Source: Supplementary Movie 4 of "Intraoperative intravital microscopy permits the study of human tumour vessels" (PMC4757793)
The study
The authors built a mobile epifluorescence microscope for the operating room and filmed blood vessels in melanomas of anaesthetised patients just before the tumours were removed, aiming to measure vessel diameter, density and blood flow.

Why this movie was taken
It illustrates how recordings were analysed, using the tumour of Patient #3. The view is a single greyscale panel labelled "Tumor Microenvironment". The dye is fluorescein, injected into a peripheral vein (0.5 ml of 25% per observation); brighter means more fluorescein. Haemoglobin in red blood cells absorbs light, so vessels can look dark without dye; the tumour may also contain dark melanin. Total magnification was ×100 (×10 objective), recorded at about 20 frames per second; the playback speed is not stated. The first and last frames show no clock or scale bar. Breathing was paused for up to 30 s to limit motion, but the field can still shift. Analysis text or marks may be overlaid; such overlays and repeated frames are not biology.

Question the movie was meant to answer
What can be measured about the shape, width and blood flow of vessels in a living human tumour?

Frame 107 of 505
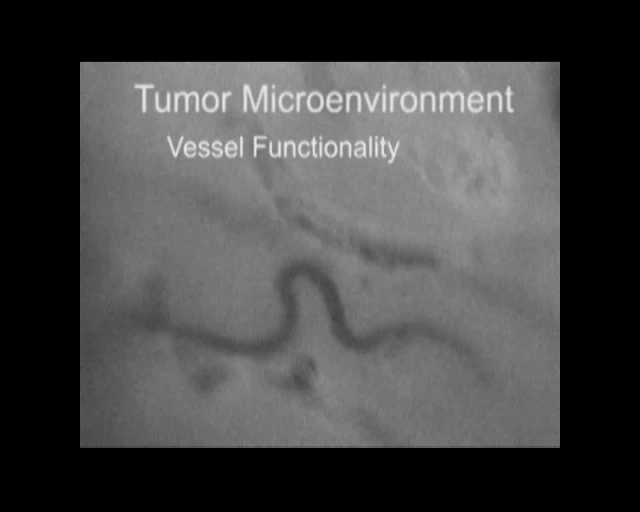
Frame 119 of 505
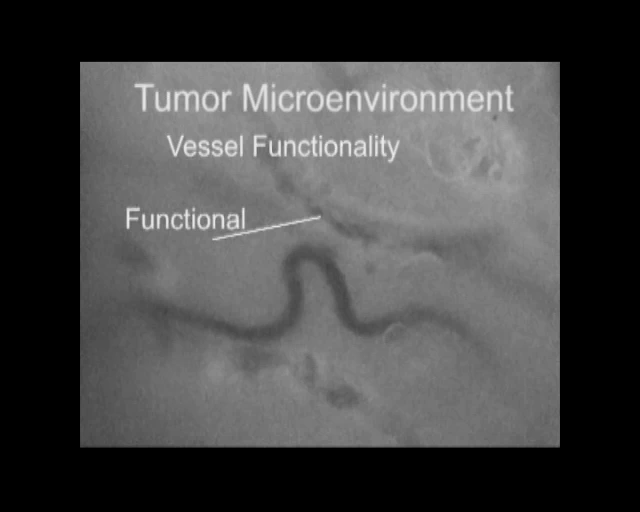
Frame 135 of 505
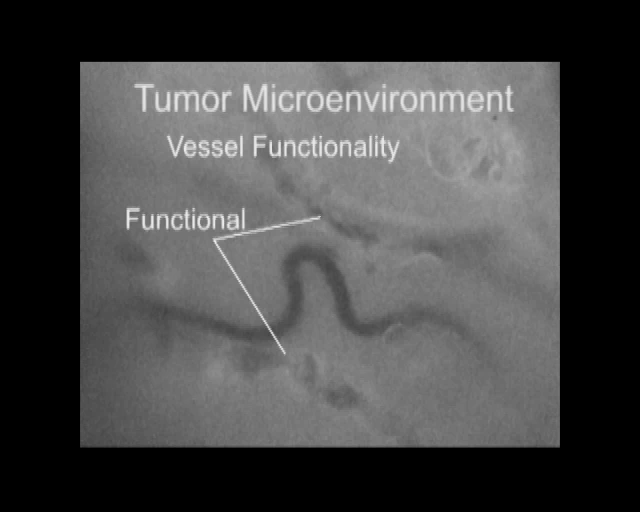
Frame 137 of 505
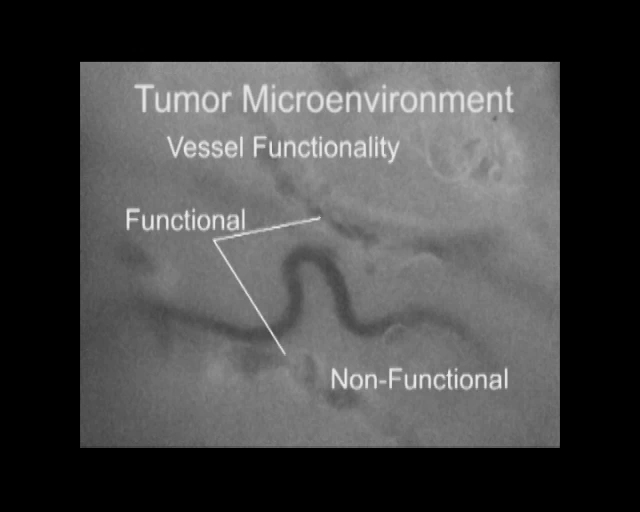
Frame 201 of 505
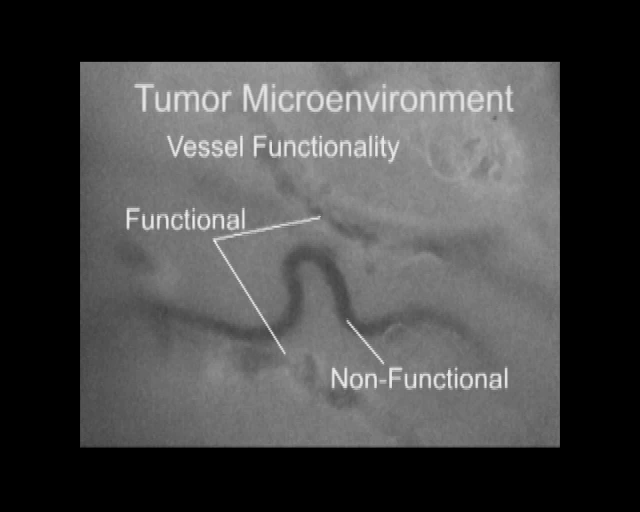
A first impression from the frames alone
The 'non-functional' hairpin could be a fast, dense, arteriole-like vessel rather than a stagnant one. Seen: the hairpin is the narrowest, smoothest and most evenly dark vessel, and nothing can be traced along it. The 71 and 46 µm vessels carry slow, broken red-cell trains. Known: arterioles are often narrower than their companion venules. At about 20 frames per second, fast, gap-free blood blurs into an even band, while slow venular blood looks granular. Inference: this pattern fits a fast feeding vessel as well as a stagnant one. If blood stood still for long, red-cell aggregates and plasma gaps might be expected, yet none appear. Judging function by visible texture could therefore label the fastest vessels as non-functional. Stasis remains possible, especially if plasma loss has packed the red cells.

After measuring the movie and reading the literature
Still-looking tumour vessel stays dark beside dye-filled neighbours
One evenly dark hairpin vessel in one patient's melanoma shows no visible movement, which very fast blood could also produce at this camera speed, but one published still of the same field shows dye in its neighbours and none in the hairpin, so a vessel without flow, as the authors say, is the better though unproven reading.

The tests that would settle this, dye arrival over time or faster imaging of the same vessel, cannot be run on these files. What follows concerns one hairpin vessel in one patient.

The first reader saw an evenly dark hairpin, labelled 'non-functional', between two vessels with broken, moving blood columns, and asked whether it might be a fast feeder.

The observation is largely right. I straightened all three vessels in 47 sharp frames, about 42 of them distinct after repeats and replays. No gap is visible in the hairpin. In 32 close frame pairs its pattern stayed within 2 pixels in 26, with the other six scattered in both directions. The same test found forward travel in 23 of 32 pairs in the lower neighbour and 20 of 32 in the upper. Changing fine texture in the hairpin is no larger than in nearby tissue. 'Narrowest' is less secure: by the movie's bar the hairpin is about 35 µm wide and the upper vessel's dark core about 29 µm, and the label lines do not share one scale. The dye-filled lower lumen in the published still does look wider.

The reader's caution is sound. At 0.05 s or more per exposure, blood faster than roughly 2 mm/s would smear plasma gaps, so a smooth dark band cannot separate standing from fast blood. Two of my measurements also fail to prove stasis: no frozen texture is resolved, and contrast follows focus too closely for a pulse test.

The published still tips the balance. Figure 2a for Patient 3 shows the same field, rotated about 85 degrees; six landmarks read by eye fit best in their true order among 720. The lower neighbour is filled with bright dye, the upper is bright and granular, and the hairpin is dark. A feeder should receive dye early, as xenograft imaging shows. The paper's criterion is no perceptible flow or fluorescence throughout observation. Movie 1 shows one similar dark vessel beside filling ones, by eye.

Against this, it is one still, dye could have passed earlier, and the landmark match was tested after I suspected it. I put stasis or near-stasis at about 75%, a fast feeder at 12%, slow packed flow at 10% and a disused channel at 3%.

So this is the paper's own non-functional vessel. The fast-feeder reading is possible but not supported. What remains is a modest, untested caution: texture alone, at this frame rate, is a poor test of function.

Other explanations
1. Fast, dense arteriole-like feeder (about 12%). FOR: exposure at least 0.05 s at 20 frames/s, so blood above roughly 2 mm/s would smear about 100 µm gaps (calculation); low fixed texture also fits; a feeder could have filled and cleared before the still. AGAINST: dark beside dye-bright neighbours in the one still; no evidence of arteriolar identity; width advantage uncertain.
2. Slow continuous flow of packed cells with little plasma (about 10%). FOR: nothing to track, dark, little dye. AGAINST: no visible front or gap in about 42 distinct sharp frames, though smooth packed blood might show none.
3. Not a vessel in use, e.g. a thrombosed or pigment-lined channel (about 3%). FOR: permanent darkness. AGAINST: regular vessel-like calibre. Not tested.
4. Focus or compression artefact: rejected for the dark band itself, which is sharp in frames where the neighbours show detail. Focus and compression could still hide faint texture inside it.

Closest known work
PMC4757793 (source, opened): nearest; same vessel, already scored non-functional. Left as new: only the question whether fast flow could be mis-scored, which is untested.
PMC7925603 (passages opened): later human intravital study of peritoneal tumours; more non-functional vessels in tumour, about 9 frames/s; the passages returned do not test fast flow.
PMC6048163 (passages opened): mouse ear; arterioles told apart by early dye and faster flow; velocity reliable only if compatible with scan speed and if cells are flowing. Same general limitation, different tissue.
PMC8426228 (passages opened): xenografts; first-pass dye at 22.3 frames/s separates arterioles from venules. The right kind of test; not human.
PMC2033749 (search listing only): transient perfusion in human melanoma xenografts. PMC7584984 (search listing only): human protocol. Neither opened.

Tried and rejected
Cardiac test: contrast follows focus (r = -0.92), not usable. Frozen versus moving texture: neither exceeds tissue, so it does not decide. Bright plasma rim: absent in the hairpin but not clear in the upper vessel either. First background strip: contaminated by overlays and frame edge, with a larger residual (7.9) than the hairpin, so replaced by tissue flanks. Frames about 295-363: overlay text on the hairpin, registration failed, excluded. Fig. 2b as a second view of this hairpin: not claimed. Searches for a frame-rate ceiling in tumour microscopy gave no direct precedent in the listings. The 40-call limit was reached, so no further test could be run for this revision.

